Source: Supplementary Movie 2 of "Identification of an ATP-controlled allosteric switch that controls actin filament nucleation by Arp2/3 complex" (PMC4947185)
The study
The Arp2/3 complex nucleates branched actin filaments. The authors remove or mutate parts of it, including the C-terminal tail of the Arp3 subunit, and test the effects on purified complex and in living yeast.

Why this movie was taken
It shows the mutant in living cells; Supplementary Movie 1 is the wild-type counterpart. The cells are fission yeast (Schizosaccharomyces pombe) of the arp3ΔC strain, in which the end of Arp3 is deleted (residues 416-427). They express Fim1-GFP, an actin crosslinking protein that marks endocytic actin patches, the actin networks at the cell cortex needed for membrane invagination. Single grey channel, one panel, spinning-disc confocal, cells on a gelatin pad at 30 °C. The paper's still images are taken through the middle of the cells; the movie is probably the same. Frames every 0.5 s, 240 frames, 120 s in total. No clock or scale bar is printed; the paper's tracking implies about 0.1 µm per pixel, unconfirmed for this file.

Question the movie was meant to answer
How do Fim1-GFP patches behave over time (number, brightness, lifetime, movement) in cells whose Arp3 lacks its C-terminal tail?

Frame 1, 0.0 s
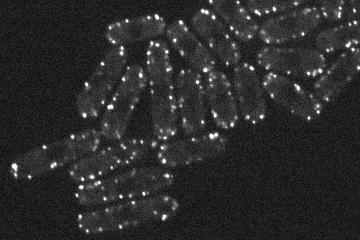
These fission yeast cells are running many rounds of endocytosis at once, each at its own site on the cortex. High turgor pushes the plasma membrane against the wall, so bending it inward needs the force of an actin network. Normally, coat proteins mark a site and recruit activators such as Wsp1. These switch on Arp2/3 complex, which nucleates new filaments as branches on existing ones. Fimbrin (Fim1) crosslinks the branches into a stiff network that helps drive the vesicle inward and is then dismantled. In wild-type cells, other studies put this cycle at roughly 20 s. Here Arp3 lacks its last residues, so the movie tests whether losing a possible regulatory element changes how patches start, grow, move inward or disassemble.

The mutant complex evidently still supports patch assembly, because Fim1-GFP forms many discrete cortical spots in every clearly visible cell. They outline the cells at the tips and along the sides, while a dim cytoplasmic haze probably represents unassembled Fim1. Brightness varies widely between spots, as expected if they are at different stages, although focus and overlapping neighbours also contribute. Fission yeast patches usually concentrate at growing tips; whether the many lateral patches here reflect the mutation requires the wild-type movie. One frame cannot reveal lifetime or movement.

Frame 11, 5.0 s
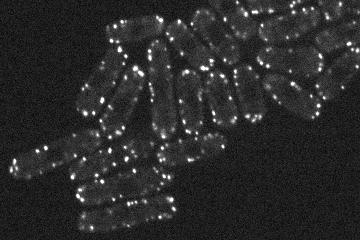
The mutant cells are renewing their endocytic actin networks asynchronously, with assembly and disassembly running side by side on cortex that stays put. At one end of the cell left of the long upright one, Fim1-GFP patches brighten into a strong cluster over about 2.5-5 s, and the short cell on its other side builds a cluster at its upper end just as quickly. Meanwhile the long cell's apical pair fades, and the very bright pair on the side of the horizontal cell below dims by mid-interval and is gone by 5 s.

So Arp2/3 without the Arp3 tail can still start new networks within seconds, and Fim1 still leaves old ones, probably as filaments are severed and debranched. Loss could also include patches moving inward out of the optical plane; inward movement is not clearly resolved here. Other patches, such as those beside the long cell's tip, persist throughout, so some lifetimes exceed 5 s. Whether these rates are abnormal needs complete tracks and the wild-type movie.

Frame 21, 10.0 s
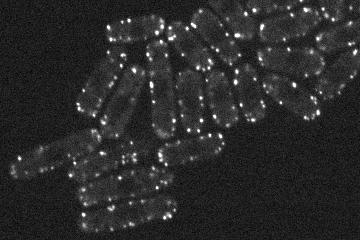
Several endocytic networks that assembled in the last interval are now being dismantled, so more of the cycle can be followed. In the short cell right of the long upright one, the apical Fim1-GFP cluster breaks into separate spots by 6 s, dims by 7.5 s and is nearly gone at 10 s, while patches on its right side brighten. In the cell left of the long one, one of the paired tip patches fades over roughly 6.5-9 s and its partner remains bright.

Neighbours can therefore age independently, which argues for local timing at each site. This is probably coat-directed Arp2/3 activation followed by filament severing and debranching. Bleaching alone cannot explain losses beside simultaneous gains.

The long cell keeps signal near its tip and intensifies an upper patch in its lateral row, suggesting some lifetimes approach or exceed 10 s, unless closely spaced patches replace one another. Inward movement remains unresolved.

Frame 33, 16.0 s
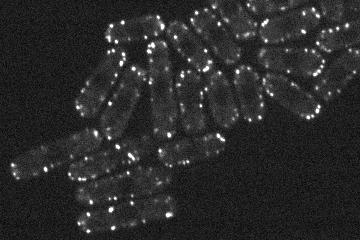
The mutant cells are now rebuilding endocytic networks in regions that had recently been cleared. The short cell right of the long upright one lost its apical cluster by 10 s, yet from about 12 s it builds new Fim1-GFP patches at that end. At its opposite end, several bright patches dim from about 13 s and are nearly gone by 16 s. Losing the Arp3 tail therefore does not prevent repeated initiation in one cortical region, although whether the exact same sites are reused is unclear. Recycling of released actin and Fim1 could help supply the new patches, but the movie cannot show that exchange.

The long cell repeats this locally: a patch at its base goes from faint to as bright as the display allows over about 10-13.5 s, while its lateral neighbour fades by 16 s. In the cell to its left, a flank patch first apparent near 11 s reaches that ceiling by about 13 s and remains bright at 16 s. Both networks thus loaded Fim1 within 2-4 s. Clear inward movement still cannot be followed.

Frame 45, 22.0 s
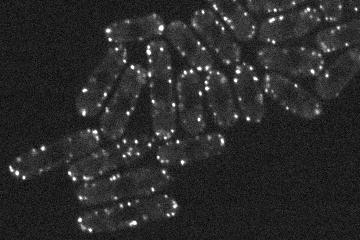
One mutant network can now be followed through most of its visible life, and it leaves the cortex as it dies. The flank patch in the cell left of the long upright one, first apparent near 11 s, stays bright to about 18.5 s, drops sharply by 19 s, and persists as a weakening spot a few tenths of a micrometre inside its old position at 19.5-20.5 s before it disappears near 21.5 s. That is roughly 10 s of Fim1-GFP signal, with loss spread over about 3 s. Movement that coincides with dimming is what wild-type Fim1 patches do (PMC7707826), and fits a vesicle pulled inward while severing and debranching strip its actin coat.

The long cell's bright basal patch gives way to several dimmer ones by 20 s, while patches brighten along its previously sparse flanks. The short cell to its right rebuilds an arc around its apex. On that cell's lower right side, a second bright patch shifts inward and toward the base over 20-22 s. With two such tracks, actin polymerisation probably still drives vesicles inward without the Arp3 tail.

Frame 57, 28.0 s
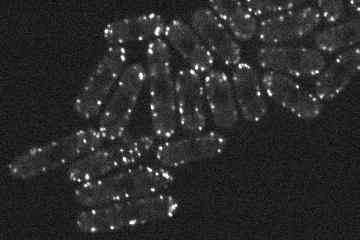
The mutant cells continue to shift endocytic activity between cortical regions. In the short cell right of the long upright one, the patch that had begun moving inward loses its bright Fim1-GFP signal by 23 s. Inward movement followed by abrupt loss fits an internalised vesicle shedding its actin coat, although it could also have left focus. On this cell's opposite flank, faint spots at about 24 s become a bright row by 26-28 s.

The cell left of the long one shows a slower build-up: diffuse signal beside its apex persists from 22 to 26 s, then condenses into a bright patch by 28 s. This may be new filaments accumulating Fim1, or out-of-focus patches replaced by one in focus. Its nearly empty base also gains patches from about 25 s, while the end cluster of the outlying horizontal cell fades over 24-28 s. Arp2/3 lacking the Arp3 tail thus still supports repeated turnover, but whether its rate is altered remains open.

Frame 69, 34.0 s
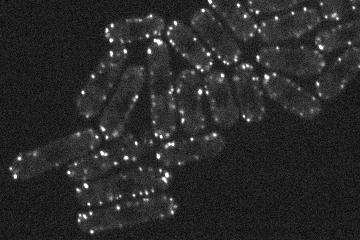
The mutant cells keep replacing endocytic networks, and sites differ in how long they hold bright Fim1-GFP signal. In the short cell right of the long upright one, a right-flank patch already faint at 28 s rises until it reaches the display's brightness ceiling by about 31 s, and it is still there at 34 s. This rise fits branched filaments accumulating and binding Fim1, but its true peak cannot be read. The row on that cell's opposite flank, bright at the start, weakens by about 33 s.

The outlying horizontal cell shows how neighbours can imitate a large network. Two adjacent side spots, separate until 29.5 s, merge into one very bright spot at 30 s, which holds to about 32.5 s and is gone by 34 s. Meanwhile that cell's recently cleared end rebuilds. The lowest cell loses most of its right-end cluster and gains one at its left end from about 33 s, so its two ends are not synchronised.

The apical patch in the cell left of the long one blurs after 29 s and disappears by 33 s. It could be one network finishing its life or patches leaving focus, and its shape does not decide between them. Inward movement remains unclear.

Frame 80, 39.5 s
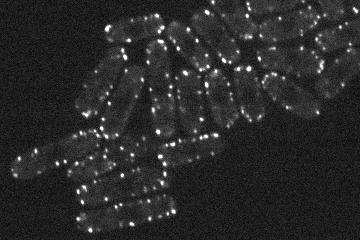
One mutant endocytic network can now be followed from build-up to loss. The right-flank patch in the short cell beside the long upright one, seen rising from about 28 s, stays at the display's ceiling to 37.5 s, is down to half by 39.5 s and is still fading. That is about 11 s above half of its displayed brightness, which fits gradual branching and crosslinking, then severing and debranching over a few seconds. It drifts only slightly inward and toward the base before fading, so internalisation is not resolved here. Lower on that flank, one of a pair shifts slightly inward and toward its neighbour by 38.5 s, but crowding makes its track uncertain.

New assembly continues elsewhere: faint spots at the same cell's apex strengthen from about 36 s, and the horizontal cell below fills a row along its upper side. On the long cell's left flank, a patch that lit up by 34.5 s stays bright to 37 s and is gone by 38.5 s, while its neighbour rises from 36 s to full brightness by 38 s. That looks like two adjacent sites firing in succession, which could mimic a single long-lived patch.

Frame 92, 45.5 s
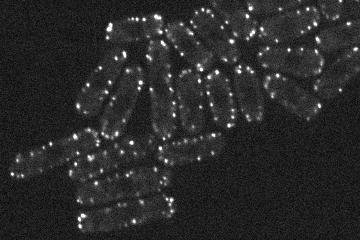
Actin networks in the mutant now show clearer signs of moving as they mature. In the short cell right of the long upright one, a basal Fim1-GFP patch holds its place until 42.5 s, shifts inward by 43.5 s, and is faint by 45.5 s. In the second horizontal cell from the bottom, a bright upper-side patch barely moves until 42.5 s, then travels toward a nearly stationary neighbour, so stage drift cannot explain it, and dims by 45.5 s. Movement late in a patch's life, followed by loss, fits a vesicle being released while its actin coat disassembles. However, the second path runs mostly along the cortex, and membrane scission is not visible.

Elsewhere, the long cell's bright basal patch survives until about 43.5 s and then fades as spots brighten on its right flank. The lowest cell now holds clusters at both ends. Just above it, two adjacent spots in the crowded group of cells appear to merge into one brighter spot by 45.5 s, so peak brightness need not report a single network.

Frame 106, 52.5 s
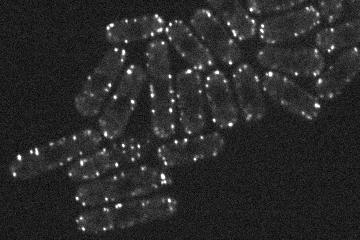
The mutant cells are moving endocytic activity around the cortex again, and this interval catches loss and assembly on a single flank. In the cell left of the long upright one, the bright Fim1-GFP pair near the apex dims from about 48 s and is gone by 52.5 s. Lower on the same side, a new patch is faint at 48-49 s and bright by 51.5 s, so this network took about 3 s to load with visible Fim1. Local activation of Arp2/3 at new coat sites would explain this, and the neighbouring losses argue against a simple refocus.

That cell's apex also brightens as two close spots become hard to separate, while its base thins to one strong patch. The leftmost upright cell loses its basal patch between 49 and 51.5 s. The long cell adds left-flank patches from about 46.5 s that persist to 52.5 s with little movement, so no internalisation is resolved there.

In the crowded group, one bright spot gives way to several small ones, probably separate patches on cortex seen face-on.

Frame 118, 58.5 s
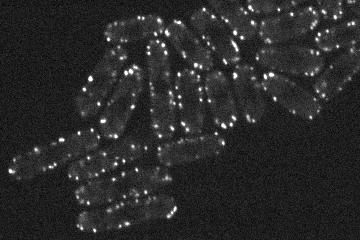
The mutant cells keep re-using cortical regions, and the gap between losing one set of networks and building the next can be only seconds. In the cell left of the long upright one, the bright apical Fim1-GFP pair fades by 54.5 s, leaving weak spots, yet a new cluster is strong there by 56.5 s. The long cell's sparse apex gains an arc of separate patches over about 53.5-57.5 s. Probably many coat sites near a tip activate Arp2/3 at similar times.

The left cell's flank patch, first faint near 48-49 s, falls below half by 57 s, giving about 8 s of strong signal. It does not stay put: from about 52 s it slides toward the apex by nearly a micrometre, mostly along the cortex and slightly inward, and dims as it goes. Late movement fits a released vesicle, although the path is oblique. A second patch beside it, apparent from 53 s, outlasts it, so the single spot at 58.5 s is a successor, not a survivor. The long cell's left-flank patches, present since about 46.5 s, weaken from about 57 s.

The second cell to the long one's right loses its apical signal while its base strengthens.

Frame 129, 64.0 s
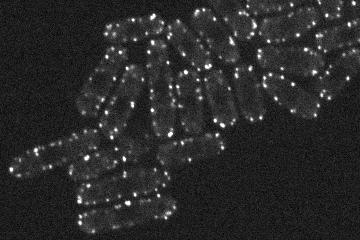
The mutant cells give a clearer hint of internalisation, as one endocytic network leaves the cortex while it ages. At the base of the cell left of the long upright one, a bright Fim1-GFP patch sits still until 59.5 s, then shifts steadily into the cell and dims by 63-64 s, as a fresh spot appears at the vacated margin from about 62 s. Neighbouring patches do not follow it, so drift is unlikely. Without the Arp3 tail, actin can probably still carry a vesicle inward, although some sliding along the curved cortex remains possible.

That cell's apical cluster disperses within about 2 s, leaving smaller spots. The leftmost cell's bright outer patch stays strong to about 61 s but is faint by 62 s, again an abrupt loss. The long cell loses the right side of its apical arc by about 62 s while its left patches persist. At its base, close spots converge into one bright spot by 63 s, probably overlapping networks rather than one unusually large patch.

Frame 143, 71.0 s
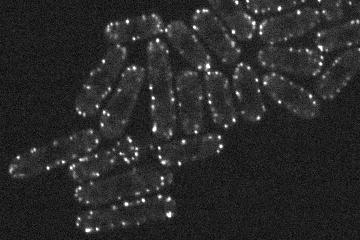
The mutant cells are reversing which end is more active, as networks age at one site and start at another. In the second cell to the right of the long upright one, the bright basal Fim1-GFP pair weakens from about 66 s, while patches strengthen along its apex and left flank by 70-71 s, the opposite of its shift near 58.5 s. At the long cell's base, the merged spot on the right fades by about 67 s, and a patch on the left, faint at 67.5 s, is already very bright by 69 s and stays so. Arp2/3 lacking the Arp3 tail can therefore still build a strong network in about 1.5-2 s.

The short cell between them lines its apex with separate patches by 67.5-68.5 s, which dim together by 71 s. The left cell's flank successor, seen from about 53 s, is gone by 70 s. That would be about 15 s of signal, but a second spot appeared just above it and merged with it by 63.5-64 s, with renewed brightening, so two overlapping networks explain it better than one long-lived one. A ring of patches sharpens in the crowded group, probably a cell end entering focus rather than a burst of initiation. Inward movement is not clearly resolved.

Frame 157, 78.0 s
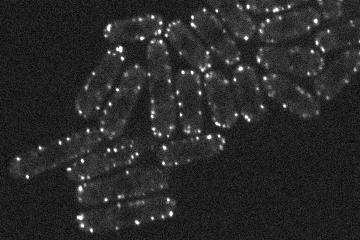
The mutant cells are restarting endocytosis over wide stretches of cortex, not only at their tips. The short cell right of the long upright one had a dim outline, but Fim1-GFP patches brighten along its apex from 73.5 s, its left flank by 75.5 s and its right flank and base by 77-78 s. This staggered gain fits independent sites activating Arp2/3, though a slight focus change may sharpen the outline.

At the long cell's base, the very bright patch that formed from 67.5 s fades by 74.5-75.5 s, giving about 7-8 s of visible signal without clear inward movement. A dimmer patch brightens almost at the same place by 77 s, within an arc of new ones. Reuse of almost the same site is possible, but a neighbouring site is equally plausible.

The leftmost upright cell builds a strong apical cluster over 73.5-75.5 s that persists, while the cell beside it loses its apical arc by 77-78 s. Fast assembly and loss thus remain intact in the mutant, but comparing rates still needs wild type.

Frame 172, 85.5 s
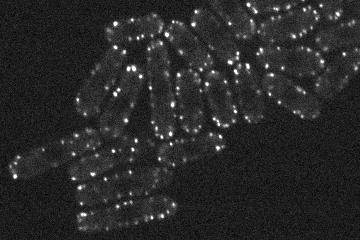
The mutant cells are again loading some networks while taking others apart, and the cell left of the long upright one shows both fast and prolonged behaviour. At its apex, one Fim1-GFP patch appears by 79 s and grows into a bright pair by 85.5 s. Its left-flank patch persists throughout and gains a close neighbour by 84 s, while a spot low on the opposite flank goes from faint to bright in about 1.5 s. Local Arp2/3 activation probably times each site, since neighbours on one cortex differ so much.

Disassembly is equally active. The leftmost cell's apical cluster, built by 75.5 s, dims by 82 s into smaller spots, and the short cell loses mid-flank patches over 80.5-83 s as others line its upper flank.

On the long cell's right flank, two spots present at 82-84 s become one bright spot by 85.5 s. They may have converged, or one faded as the other brightened. No patch clearly moves inward.

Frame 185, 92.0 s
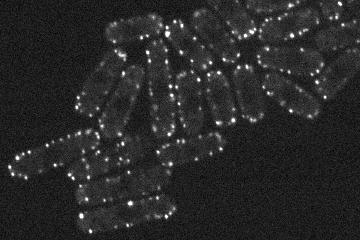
The mutant cells are clearing endocytic networks from some tips while starting many along flanks and at opposite ends. In the cell left of the long upright one, the bright apical Fim1-GFP pair that formed from 79 s holds to 86.5 s, fades by 87.5-89 s and is nearly gone by 91-92 s, as patches appear around its base. The short cell's basal arc likewise disappears by about 89 s, while its apex and upper flank remain active.

The long cell fills both flanks with rows of separate patches from about 87.5-89 s, and the outlying horizontal cell builds an evenly spaced row along its upper side. Such widespread initiation fits many coat sites independently activating Arp2/3, although a small focus shift may sharpen these rows.

On the lowest cell's upper side, close spots at 89 s become one very bright spot by 90 s, which persists at 92 s. Overlap of two networks is as likely as rapid growth of one, so its brightness does not prove excess actin. Clear internalisation is still not resolved.

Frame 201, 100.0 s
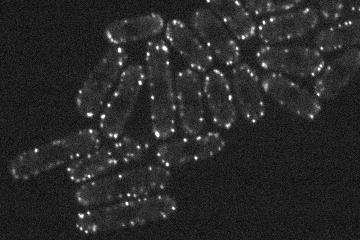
The mutant cells are taking down whole rows of endocytic networks while loading new ones elsewhere. In the outlying horizontal cell, the evenly spaced Fim1-GFP row, complete only since about 91 s, stays bright to 96 s, then mostly fades with its tip cluster by 98.5-100 s. One member of the row stays bright and sharp to 100 s among its fading neighbours, so a simple loss of focus on that side cannot be the whole explanation. Patches that started close together in time would also age together, which is a likely cause.

In the long upright cell, the right-flank row thins after about 94.5 s. A base patch strengthens from 96 s and is very bright by 97.5 s, and another brightens at the apex by 98.5 s. A left-flank patch peaks near 97.5-98.5 s and starts to dim by 100 s with little movement. The cell to its left loses its upper-left patch after 97.5 s as base and opposite-flank patches gain signal.

Arp2/3 without the Arp3 tail therefore still supports assembly late in the movie, but internalisation is not clearly resolved here.

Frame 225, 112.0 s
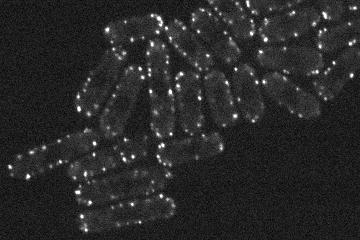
The mutant cells are replacing networks within seconds, and one flank shows a full handover. On the long upright cell's right side, a Fim1-GFP patch that was modest at 100 s is very bright by 102 s, stays bright to 108 s without moving, dims by 110 s and is nearly gone at 112 s. About 10 s of signal is similar to the earlier right-flank track in the short cell. Farther up the same flank, another patch brightens from 108 s, so this side stays active as separate sites take over.

In the second cell to its right, two left-flank patches peak at 104-106 s. By 108 s the lower one is a faint smear slightly inside the margin, as expected if a vesicle leaves while its actin coat is dismantled, though defocus could look similar.

The outlying horizontal cell rebuilds its upper row, which had thinned to one bright patch by 100 s, and the short cell loads its upper-left shoulder over 108-112 s. Arp2/3 initiation therefore still recurs near the movie's end.

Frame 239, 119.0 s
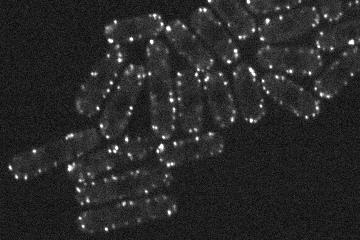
The mutant cells are still starting and dismantling endocytic networks at the end of the two minutes, so losing the Arp3 tail has not exhausted or frozen the cycle. In the crowded group, a Fim1-GFP spot that is faint at 113 s is very bright by 116.5-117 s, then resolves into close spots by 119 s, so its peak probably sums several networks. At the long upright cell's lower left, two patches merge into one by 116.5 s, which has begun to dim by 119 s. Its neighbour on the left gains right-flank patches from 116.5 s.

The leftmost cell's bright basal patches blur by 116.5 s and leave only haze by 118-119 s, as new patches line its opposite flank. This fits actin disassembly, although defocus may contribute and inward movement is not clear. The outlying cell's upper row thins a second time, to one bright mid-flank patch and a cluster near one end.

Fast assembly and loss persist throughout, but altered lifetime, brightness or motility can be judged only by tracking many patches against wild type.

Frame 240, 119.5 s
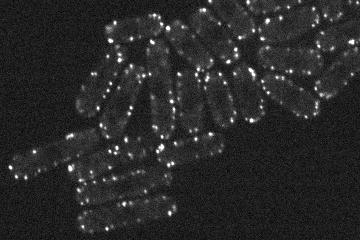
The mutant cells barely change in this last half-second, as expected when each endocytic network takes several seconds to assemble and come apart. Nearly every Fim1-GFP patch keeps its neighbours and position, including the long upright cell's right-flank row and the tight groups in the crowded cells. In the cell to the long one's left, the lower of two right-flank patches looks brighter and a faint spot shows beside the base, possibly networks loading Fim1, but one frame cannot separate that from flicker.

This stability means patches can be linked from frame to frame except where they crowd together. The movie ends with networks still at mixed stages, so Arp2/3 without the Arp3 tail sustains asynchronous turnover for two minutes. Across the whole movie, well-isolated patches last a median of about 10.5 s, against about 14.5 s for patches tracked the same way in the wild-type counterpart, so mutant networks turn over faster. Most isolated patches end only a pixel or two nearer the cell interior and about a quarter move further, much as in wild type, so the mutant shows no obvious loss of internalisation.

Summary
Fission yeast endocytose against high turgor. Coat sites activate Arp2/3 complex, Arp2/3 builds branched actin, Fim1 crosslinks it, and severing and debranching then take the network apart. In these arp3ΔC cells the cycle was already running asynchronously at 0 s and was still running at 119.5 s, with many Fim1-GFP patches on tips and flanks in every clear cell. Networks loaded visible Fim1 in about 1.5-3 s (48-51 s, 67.5-69 s), and some vanished within about 1 s (61-62 s). The best-followed network, on the short cell's flank, rose over 27-31 s, stayed at the display's ceiling to 37.5 s and was gone by 40.5 s. Inward shifts came late in a patch's life, with dimming (18.5-21 s, 20-23 s, 42-45 s, 59-66 s). Activity moved between regions: apical clusters dispersed and re-formed within seconds (54-56.5 s), many flanks filled at 73-78 s and 87-92 s, and one row thinned by 100 s and again by 119 s.

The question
The movie answers much of it when set beside its wild-type counterpart. Number: about 240-255 patches are detectable in the field at any time, with no trend over 120 s. Density per cell area is similar to wild type, although crowded wild-type tips are undercounted. Lifetime: isolated mutant patches last a median of about 10.5 s, wild-type ones about 14.5 s. Each mutant cell's median (9.5-13 s) lies below every wild-type cell's (13-18 s), and signal fluctuations also decay faster (half in 3.3 s against 5.4 s). So turnover is quicker without the tail. The wild-type sample is only five cells in one field, and absolute values depend on detection. Movement: patches end a median of about 1.3 pixels nearer the interior in both strains, and about a quarter move more than two, so internalisation looks intact. Brightness: it cannot be compared, because bright patches saturate and the brightest often overlap (30 s, 90 s, 116.5 s). The one apparent 15 s patch (53-70 s) was also two that merged.

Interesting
First, Fim1 patches are less confined to tips. The outer fifth at each end holds a median of 61% of patch signal in mutant cells and 76% in wild-type cells, which carry bright tip caps. The Arp3 tail is described as autoinhibitory (PMC12592476), so losing it might loosen spatial control as well as speed turnover. Confidence is moderate for the difference and low for the cause, since cell-cycle stage and growth differ. Compare stage-matched cells with a coat marker, to see whether flank actin lacks coats.

Second, adjacent sites often fire in succession (37 s, 62 s, 77 s). New patches begin within 3 s of a loss 4-7 pixels away about 1.5 times as often as chance, but this is equally true of wild type, and broken tracks of moving patches could contribute. Filaments severed from a dying patch might seed its neighbour. Dip1 can also start a network without any pre-existing filament (PMC7707826). Confidence is low. A coat marker with cofilin and dip1 mutants would test it.

Third, rows and tip clusters sometimes seem to appear and fade together, and the second cell to the long one's right switched emphasis from base (58.5 s) to apex (70-71 s) and back (85.5 s). Across the whole field, however, neighbouring patches start together no more often than chance, so shared timing, for example through Cdc42, is not a general rule here. Individual episodes could be chance or small focus shifts. Z-stacks with an active-Cdc42 reporter would test them.

